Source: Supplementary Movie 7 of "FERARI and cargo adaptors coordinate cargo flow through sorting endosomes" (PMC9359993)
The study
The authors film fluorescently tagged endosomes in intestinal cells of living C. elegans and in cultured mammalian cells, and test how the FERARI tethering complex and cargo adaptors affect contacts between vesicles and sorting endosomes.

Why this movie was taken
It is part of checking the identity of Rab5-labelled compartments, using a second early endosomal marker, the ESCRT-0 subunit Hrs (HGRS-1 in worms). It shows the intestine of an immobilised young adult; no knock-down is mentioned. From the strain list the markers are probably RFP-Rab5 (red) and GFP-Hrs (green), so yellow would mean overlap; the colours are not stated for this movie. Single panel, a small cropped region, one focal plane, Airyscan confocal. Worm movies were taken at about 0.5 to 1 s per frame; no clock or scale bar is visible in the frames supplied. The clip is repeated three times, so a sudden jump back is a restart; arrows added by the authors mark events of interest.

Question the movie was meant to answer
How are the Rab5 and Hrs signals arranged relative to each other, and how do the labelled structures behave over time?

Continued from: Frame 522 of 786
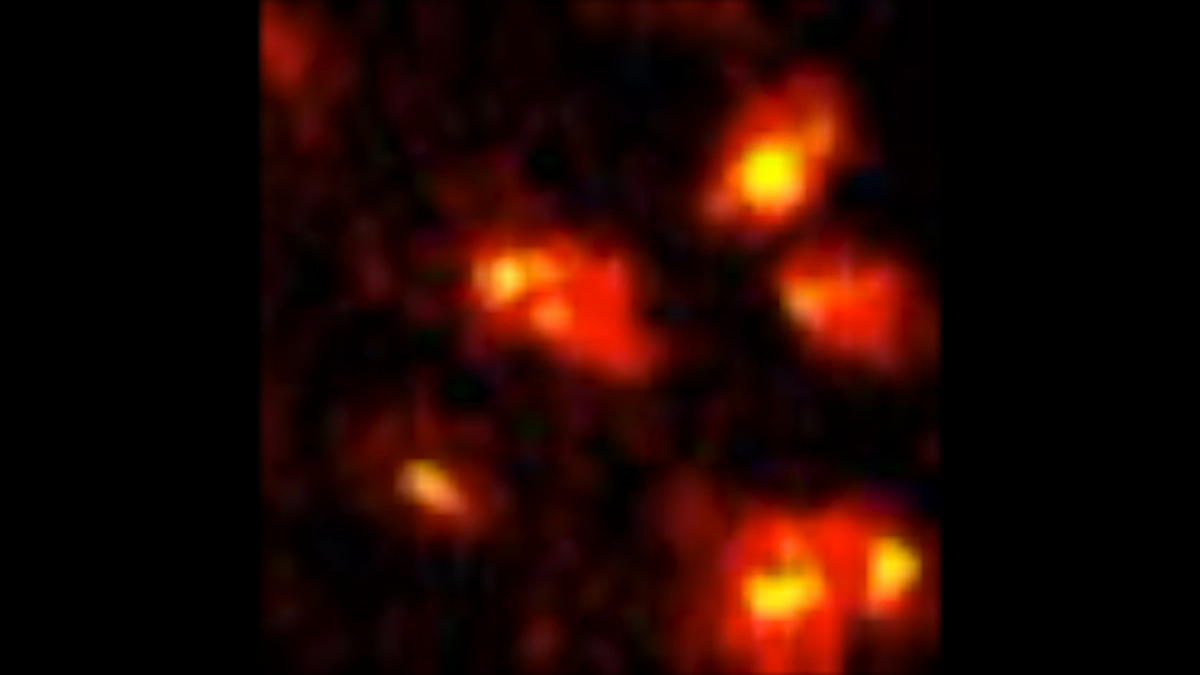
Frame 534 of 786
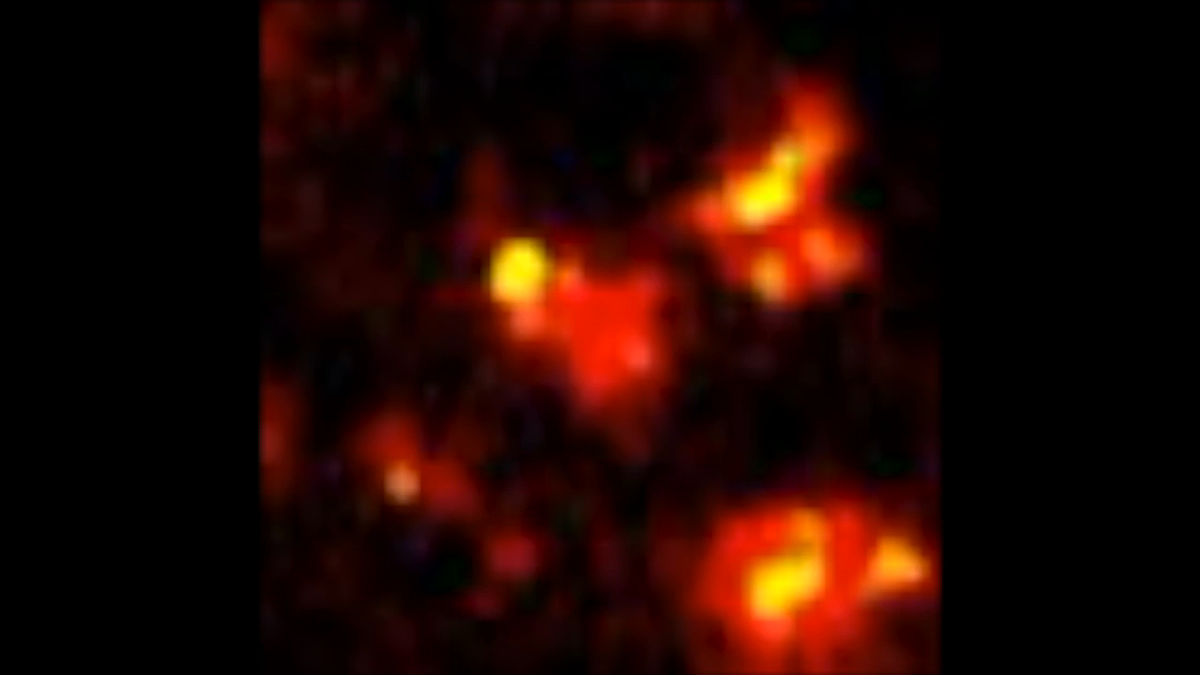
The large neighbour re-engages its Rab5-rich lobe before its own Hrs rearranges, in footage already seen in the interval ending at frame 322. The lobe swings in and a Rab5 bridge appears within about one acquired image. Only later does the main Hrs domain stretch, and it extends away from the bridge toward the far end. Contact therefore does not visibly draw Hrs across, whether the membranes have fused or are only tethered.

The central endosome's outer Hrs domain brightens just as abruptly, while a faint inner patch remains in the body. The endosome's total Hrs dips and then recovers to about its earlier level, and the far-side compartment loses Hrs signal during the dip, so a slight focal shift probably explains part of both changes. The outer domain then separates more gradually, held by a narrow junction with a weak Hrs spot and a Rab5-rich knob beside it, resembling incomplete fission or a docked compartment pulling away.

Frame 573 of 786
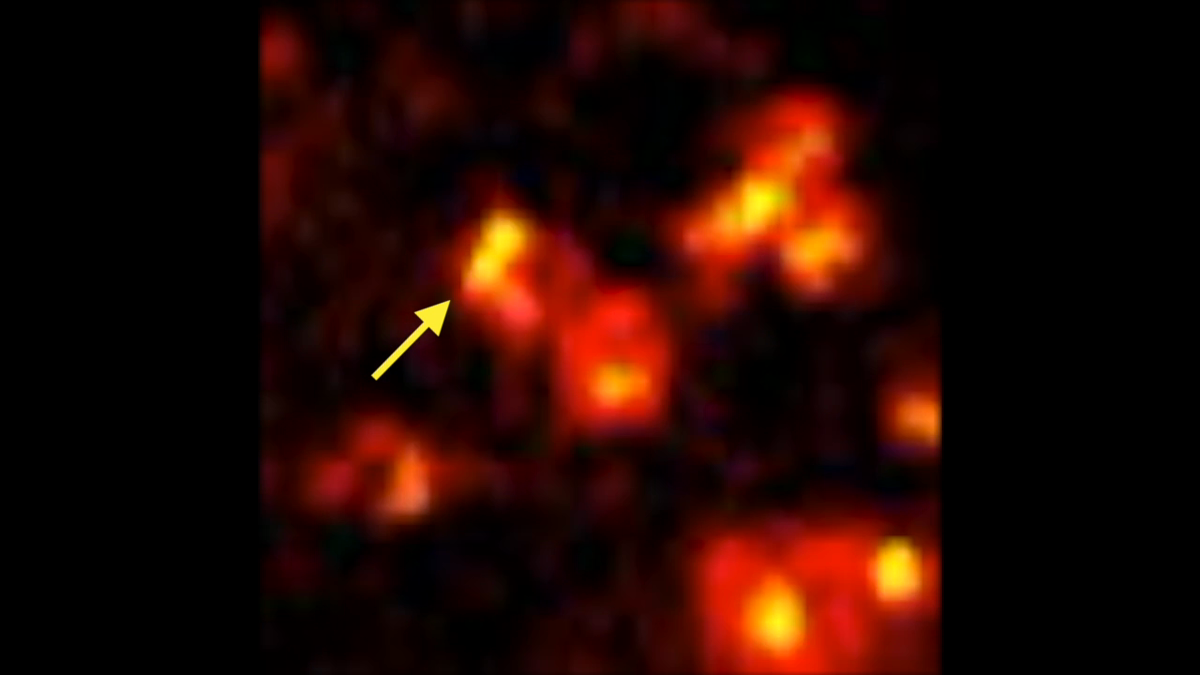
The central endosome meets a small Rab5 vesicle at its outer Hrs domain, in footage already seen in the interval ending at frame 361. The order of events is clearer this time. Weak Hrs spots appear in the Rab5-rich body, and a patch forms at the end opposite the outer domain and compacts while the two parts are still joined. The vesicle then comes into view beside the outer domain, almost free of Hrs at first; weak Hrs shows as it rounds up, it hovers and retreats once, and it disappears into the domain within about one acquired image of touching. The hovering before contact fits tethering ahead of fusion, and the domain's Hrs grows as the vesicle vanishes, though focus may exaggerate that.

Separation comes last and fast: the body draws back, and the Hrs-bearing piece by the arrow keeps a Rab5-positive knob, with a Rab5 strand left between them. This order fits fission in which each part carries its own Hrs assembly, and the strand could be a thinning neck. It is seen in only one acquired image, so undocking or a passing narrowing remains possible.

In the large neighbour's lobe, one Hrs patch vanishes and the final domain forms on the opposite side from the survivor, so a turning lobe or mobile patches fit as well as gathering.

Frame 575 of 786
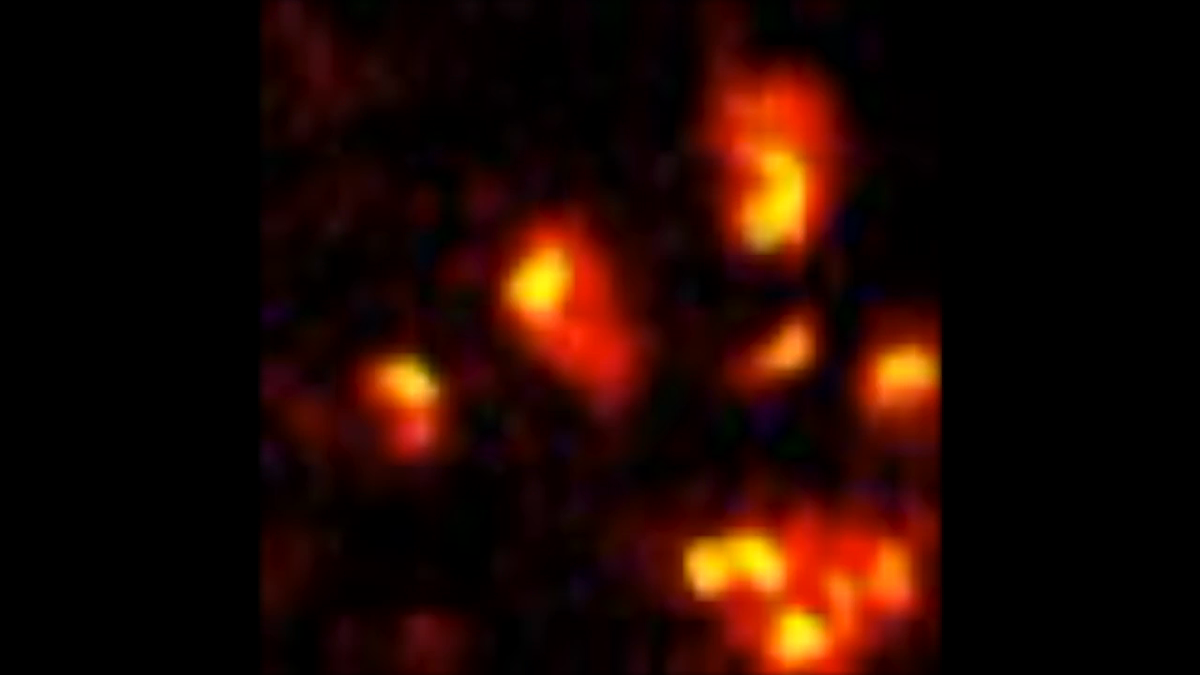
The endosomes did not rearrange here: every compartment changes at once because the clip has restarted for its third and last play. The central endosome is again one Rab5 body with Hrs at one end, and the large neighbour again has a single strong Hrs pool. The footage ended just as the Hrs-bearing piece pulled away from the central endosome, in a single acquired image and with Rab5 signal still between the parts, so the movie cannot show whether that was fission or another reversible parting like the earlier ones.

The opening arrangement shows that Hrs polarity is not limited to large endosomes. The small separate compartment beyond the central endosome also carries a Hrs cap beside a Rab5-rich, low-Hrs knob, much like the piece that was parting at the end of the pass. A small compartment with its own Hrs domain could therefore arise by division of a larger endosome, though this one's origin is not seen, and at this size two touching vesicles could look the same.

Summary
In worm intestinal cells, sorting endosomes separate cargo for recycling from cargo for degradation. Rab5 recruits tethering and fusion factors. Hrs is known to bind PI3P and ubiquitinated cargo, starting ESCRT sorting. One pass of about 212 frames, holding about 71 acquired images (roughly 35 to 70 seconds at the usual worm rate), was played three times, restarting at 363 and 575, so there is only one biological sequence. At frame 153 the central endosome carried Hrs at one end of a longer Rab5 body. It then met three smaller compartments, each marked by an arrow. A small low-Hrs vesicle, probably from a dividing compartment nearby, met its Rab5-rich flank by 196 and blended in, though dim Rab5 membrane reappeared there around 220. A compact Hrs-rich compartment left the crowded group, returned, and joined between 256 and 271; its Hrs domain partly separated and reattached by 292. A third vesicle with weak Hrs came into view at 340, touched the outer Hrs domain at 352 and was gone by 355. In the last image that domain began to part from the body. The large neighbour repeatedly lost and regained contact with a Rab5-rich lobe, while its Hrs spread, split and gathered.

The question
The movie answers this largely. Hrs occupies discrete domains on or against Rab5-positive compartments, with much Rab5 membrane Hrs-poor. Frame 153 (repeated at 363 and 575) shows the polarity, and 271 (repeated at 483) shows two Hrs domains on one Rab5 body. This supports calling these compartments early sorting endosomes. Small Rab5 compartments with little, weak or strong Hrs approach and merge with the central endosome (175–196, 256–271, 340–355); the authors' legend counts three fusion events. One focal plane cannot by itself separate fusion from docking, or domain movement from rotation, and nothing here tests FERARI.

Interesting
First, Hrs domains spread, regather and change flank within seconds (265–271, 292–310). After the Hrs-rich compartment joined, total Hrs was close to the sum held before. In human cells Hrs builds up over about two minutes (PMC6062606), so existing assemblies probably rearrange. I am moderately confident of that, less so of coalescence. Fast volumetric imaging, with Hrs photoactivated in one patch, would separate this from rotation.

Second, joining looks hesitant: the compartments hover, retreat or partly let go before or after contact (217–232, 256–292, 340–355). Tethering before fusion, or kiss-and-run, would explain this. My confidence is low to moderate, because focus changes can mimic it. A lumenal cargo marker would show whether contents pass, and repeating it without a FERARI subunit would test the tether.

Third, a new Hrs domain formed opposite the old one before the central endosome's parts began to separate (337–361), so each part kept Hrs. Domain duplication might prepare division. My confidence is low: the parting fills one image, its Rab5 signal dips no lower than in earlier narrowings that reversed, and the clip ends there. Longer recordings with a membrane marker could test it.

